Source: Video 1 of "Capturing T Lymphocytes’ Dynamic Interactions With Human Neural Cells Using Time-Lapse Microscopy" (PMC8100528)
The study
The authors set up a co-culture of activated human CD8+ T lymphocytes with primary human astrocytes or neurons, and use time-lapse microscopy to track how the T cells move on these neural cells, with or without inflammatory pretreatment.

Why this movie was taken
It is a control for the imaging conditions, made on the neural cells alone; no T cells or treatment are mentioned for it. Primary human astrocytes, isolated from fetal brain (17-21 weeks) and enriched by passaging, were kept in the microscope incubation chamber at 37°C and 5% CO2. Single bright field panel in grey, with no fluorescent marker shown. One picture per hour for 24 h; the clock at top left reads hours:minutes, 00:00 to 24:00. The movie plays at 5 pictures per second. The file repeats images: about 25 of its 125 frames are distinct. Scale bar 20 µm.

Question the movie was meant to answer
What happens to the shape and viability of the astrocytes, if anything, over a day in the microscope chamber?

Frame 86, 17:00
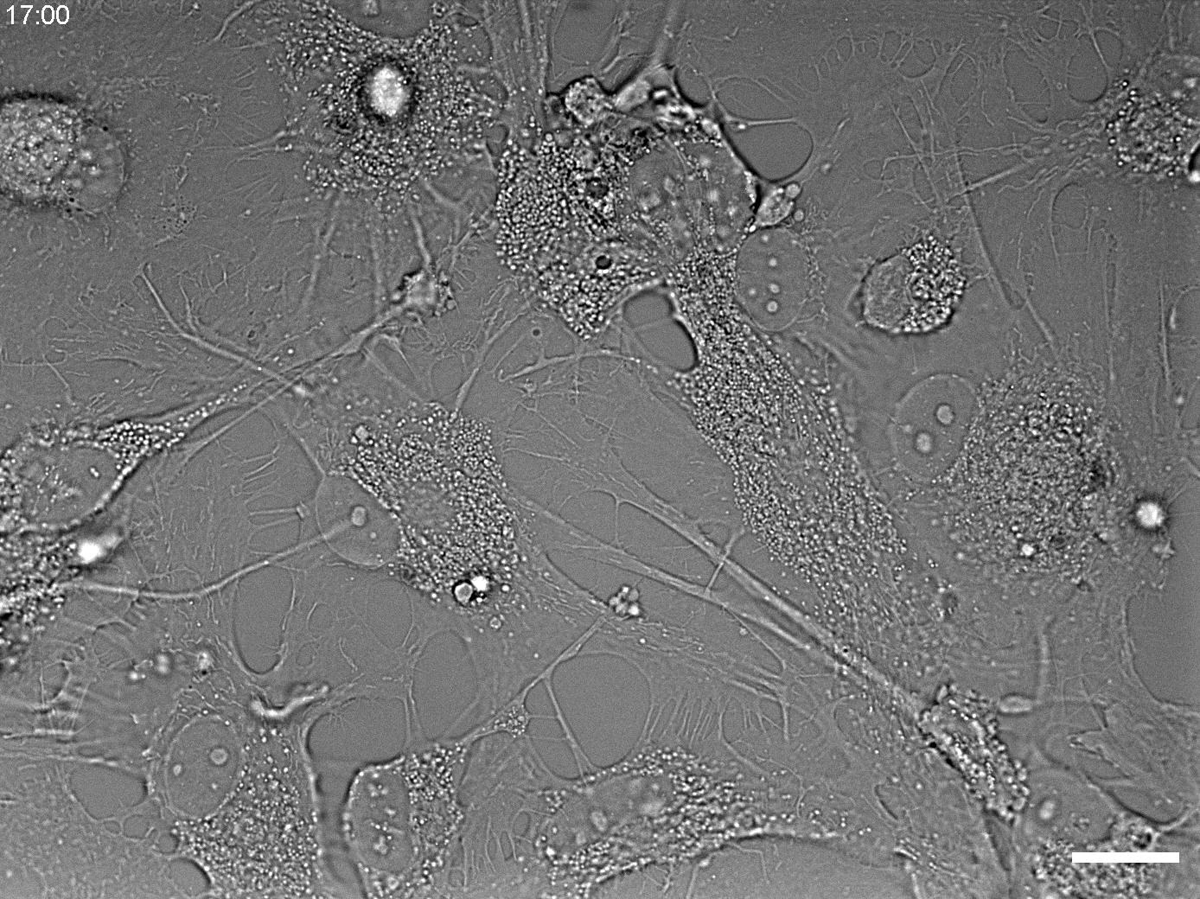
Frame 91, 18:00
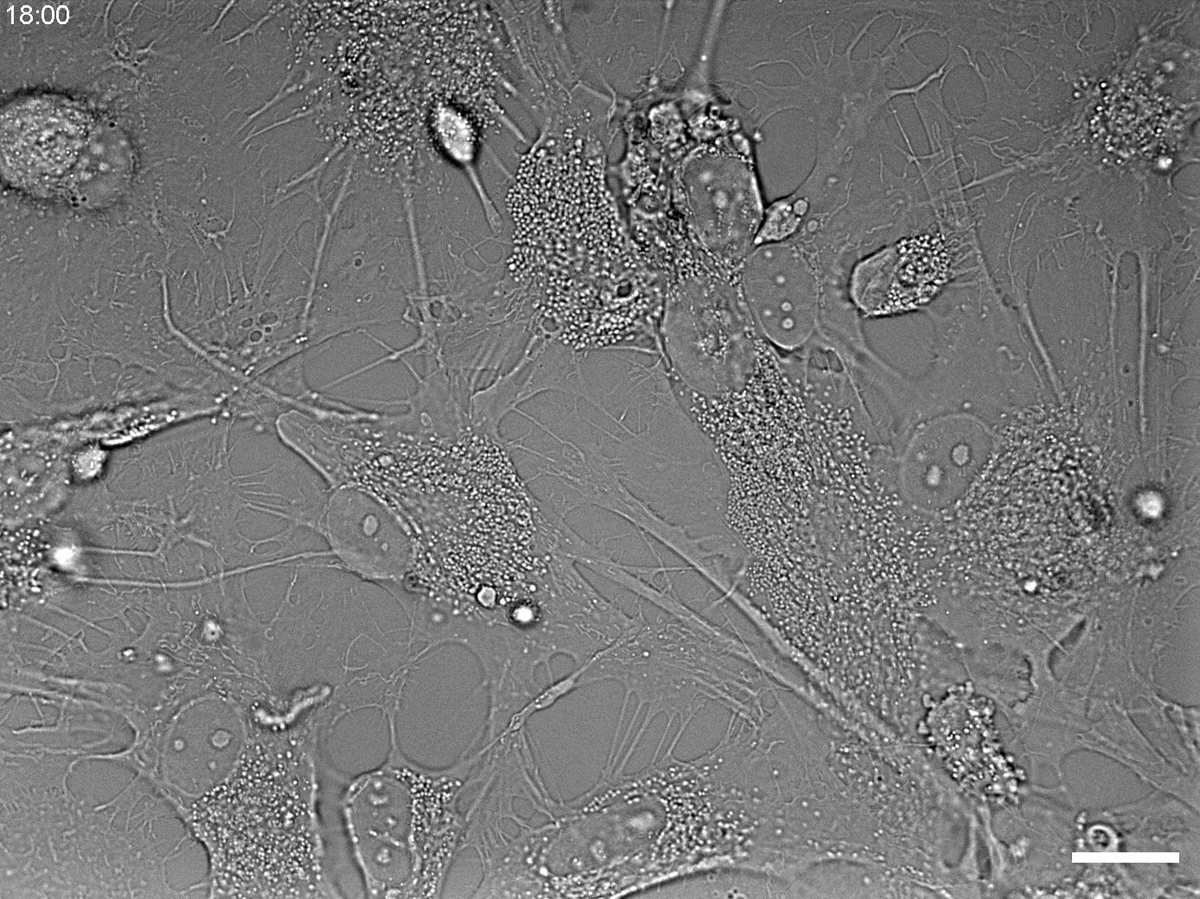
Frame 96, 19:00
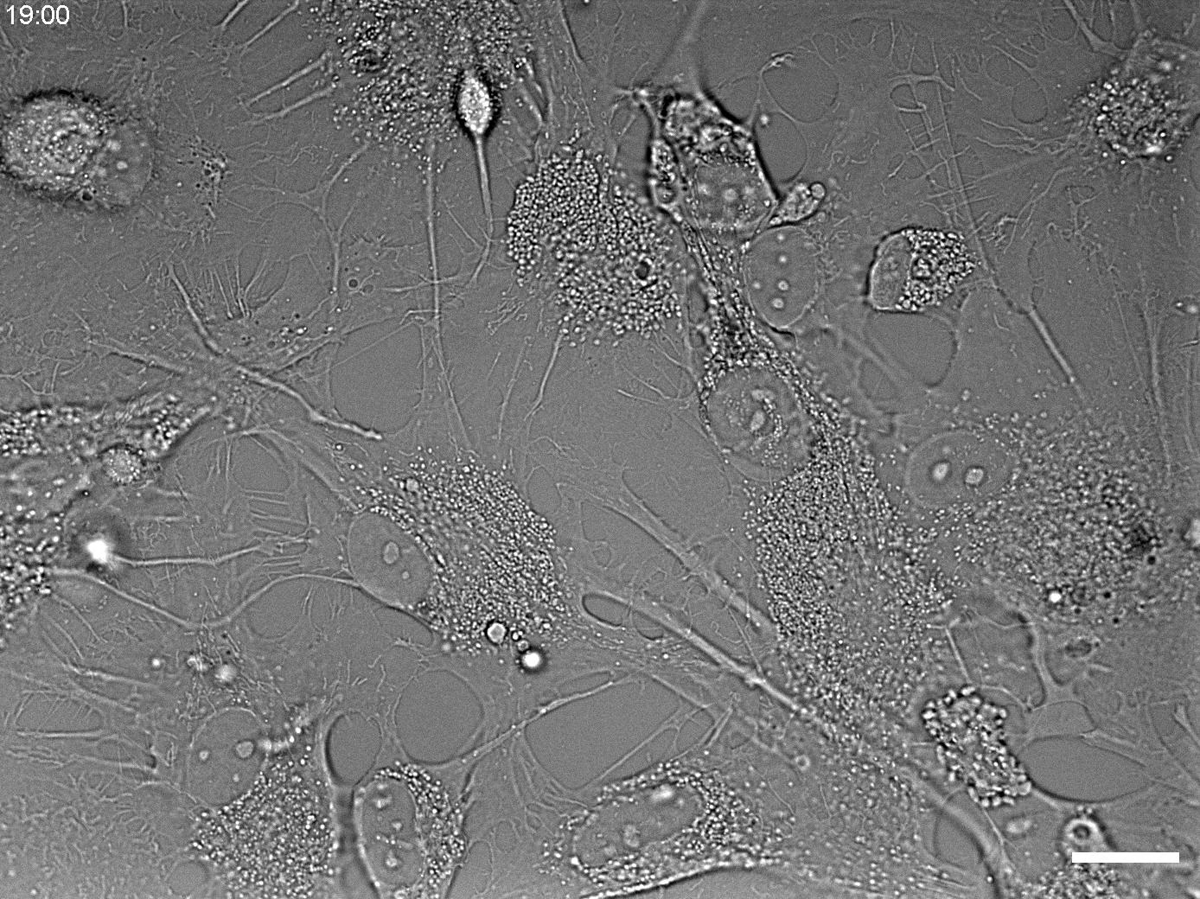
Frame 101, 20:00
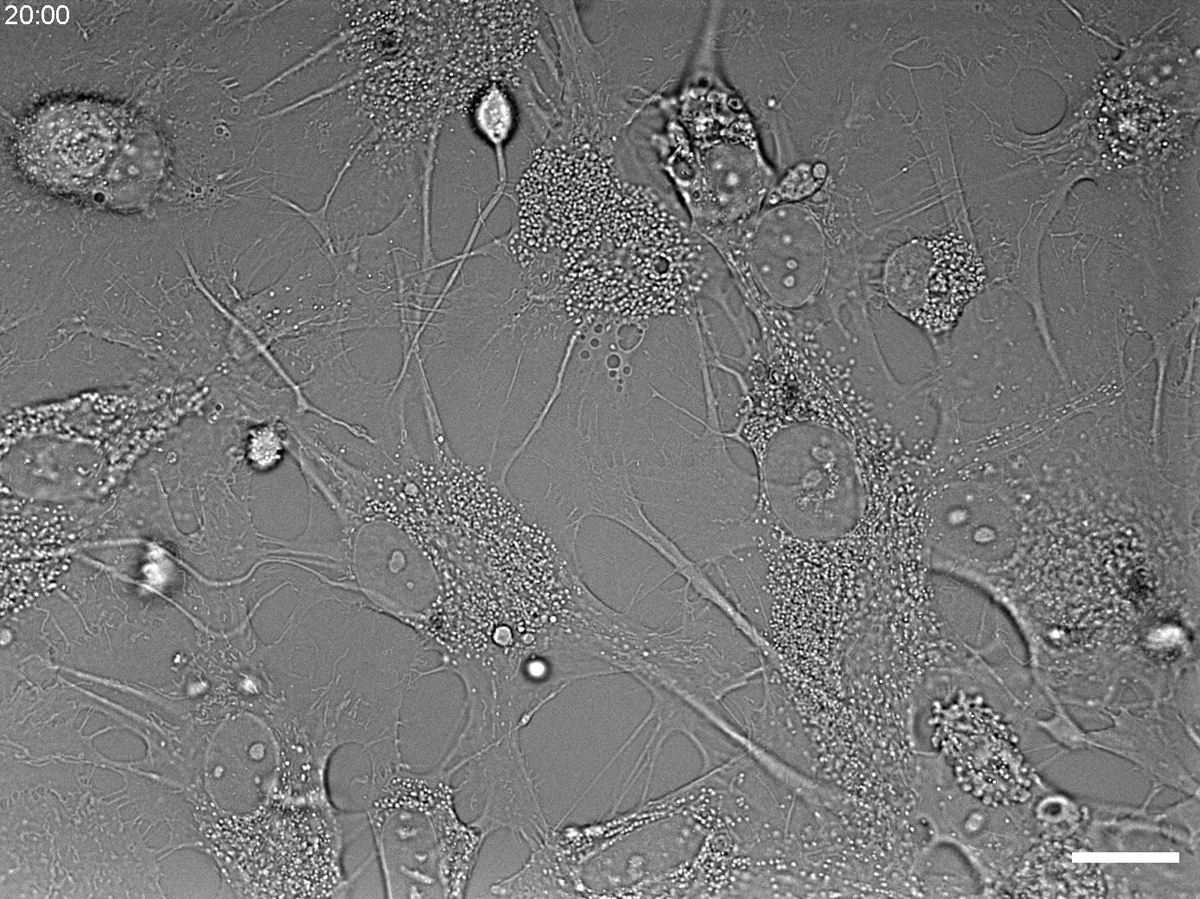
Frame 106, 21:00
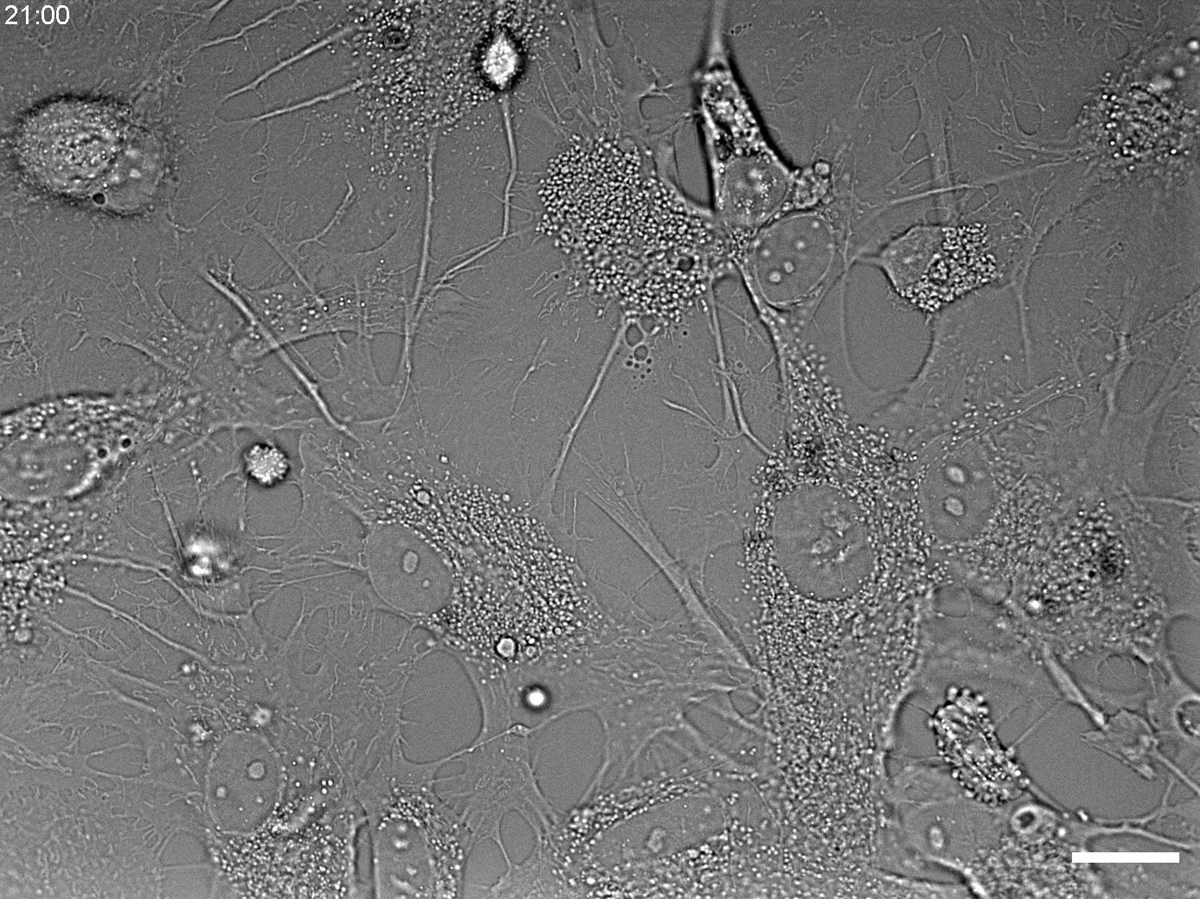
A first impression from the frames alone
Both travelling nuclei slow down hour by hour, more like relaxation than steady motor transport. Seen, as approximate hourly steps: the first nucleus moves about 25, 17, 15, 11 and 6 µm between 17:00 and 22:00, then almost stops. The second moves about 35-40, 20 and 7 µm between 21:00 and 24:00. Inference: a large first step followed by shrinking steps is what a stretched viscoelastic cell would give after release from a constriction, or a nucleus returning to a centred position. Steady motor-driven pulling or steady crawling would more naturally give even steps. Only two nuclei and few time points support this, and the second one's first step depends on its inferred identity.

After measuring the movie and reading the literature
Nuclei slow after squeezing through a cell neck
In one astrocyte control movie, two of two nuclei that pass a narrow neck jump through it and then slow over the next hours; hourly pictures cannot tell whether they are recoiling or being carried, and a similar surge-then-slow pattern is already described for other cells crossing a constriction.

What cannot be tested comes first: one movie, one neck, two nuclei, hourly pictures and no perturbation. Nothing here measures force, so every statement about cause is inference.

What is seen: 2 of 2 nuclei that pass the neck slow afterwards. Each picture is held for five frames. Corrected by neighbouring nuclei, the first moves 26.6, 14.1, 14.4, 10.2, 8.1, 3.5 and 1.4 µm per hour from 17:00; the second waits at about 1-5 µm per hour, then moves 40.7, 24.4 and 4.7 µm. Ellipse fits give nearly the same steps. Single steps carry about ±3 µm. Constant speed is rejected for the first nucleus overall, but exponential decay is not separated from a straight-line decline, and the middle four steps alone fit constant speed.

The inference of relaxation rather than motor transport is not supported. Motor-driven cells also slow as load and shape change. For the first nucleus, nearby cytoplasm slows too: a dark granule patch 16-18 µm behind takes steps of 16.3, 11.7 and 6.4 µm. This holds for 3 of 5 hourly intervals. In the last two the patch moves 6.8 and 5.3 µm while the nucleus nearly stops, closing the gap to 10.9 µm, which speaks against simple joint transport. No such patch was measured for the second nucleus. The granular band ahead extends in the hour of the first large step, but that measure is rough.

Recoil predicts a stretched nucleus that rounds up. Fitted aspect ratios for the first nucleus run 1.10, 1.37, 1.24, 1.12 from 18:00, too noisy to show it. The upper body leaves its top attachment only between 22:00 and 23:00, after most of the first nucleus's motion. It coincides with the second nucleus's 23 µm step, so recoil may contribute there, though not to the preceding 40 µm step. Recoil within an hour stays possible.

The best account is front-led migration through a narrow place, at about 0.6, with active centring at 0.2 and recoil at 0.13. The source paper says only that shape and viability showed no abnormal change; Figure 1A and Supplementary Figure 1 contain no nuclear time course. The other 24 h control shows neurons and no passage. The nearest known work, PMC11338266, measures and models nuclear acceleration into and deceleration out of a channel; PMC6627020 describes nuclear recoil on pore exit. What remains new is the setting: a natural neck in a human astrocyte culture, seen once.

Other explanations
1) Passive viscoelastic relaxation or recoil after release (the finding's reading), probability about 0.13. For: exponential fits N1 slightly better than a line; N1's fitted aspect ratio falls from 1.37 at 19:00 to 1.12 at 21:00. Against: that ratio is 1.10 at 18:00, just after the largest step, and then rises, so no stretched-then-rounding sequence is resolved (0 of 2 nuclei clearly; fits are noisy). The fitted time constant, about 3 h, is long beside the 20 min nuclear shape recovery in PMC11338266 (other cells, shape not position). N1's motion is nearly over before the upper body leaves its top attachment between 22:00 and 23:00. For N2, that detachment falls in the hour of its 23 µm step, so recoil could contribute there, but not to its earlier 40 µm step. Fast recoil inside one hourly step is not excluded.
2) Active return to a centred position, about 0.2. For: N1 stops inside a wide granular area and the patch uncouples late. Untested: centroid not measurable.
3) Drift or tracking artefact, about 0.05. Neighbours shift by up to about 9 µm in an hour, but correction and a second centre measure keep the decline.
Remainder (about 0.02): other causes. Motor transport need not be steady, so shrinking steps do not separate these accounts.

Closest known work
Nearest: PMC11338266 (opened by passages). Tumour-cell nuclei accelerate into a narrow hydrogel channel and decelerate on leaving; shape relaxes in 20 min. Same: surge then slowing around a constriction. Differs: engineered channel, cancer cells, many transitions, model.
PMC6627020 (opened by passages): slow pore negotiation, then a speed peak with nuclear recoil on exit in HT1080 cells; asks about rear detachment and other contexts. Differs: 3D pores, 4-5 min frames. It supports recoil as a real mechanism, though not shown here.
PMC3972233 (opened by passages): glioma nuclei on lines move at tens of µm/h, mainly dynein-dependent in C6, myosin-dependent and coupled to the cell in U87. Differs: oscillation, no neck.
PMC12392504 (opened by passages): model of crawling cells crossing a bridge. Differs: whole cell, theory.
Left as new: only the setting, two nuclei passing one natural neck in a human fetal astrocyte culture.

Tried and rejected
Whole-frame phase correlation gave inconsistent shifts (up to 159 px), not used. Patch matching gave heterogeneous shifts, so no single stage drift. Unseeded chain tracking of landmark nuclei slid off target and was replaced by seeded matching; landmark B moves and rotates strongly and was left out. Front tracking by granule texture is only rough. Nuclear shape by ellipse fit is too noisy to show rounding. Searches for LINC-dependent recentering, nuclear recoil after displacement and rear detachment gave no closer match.

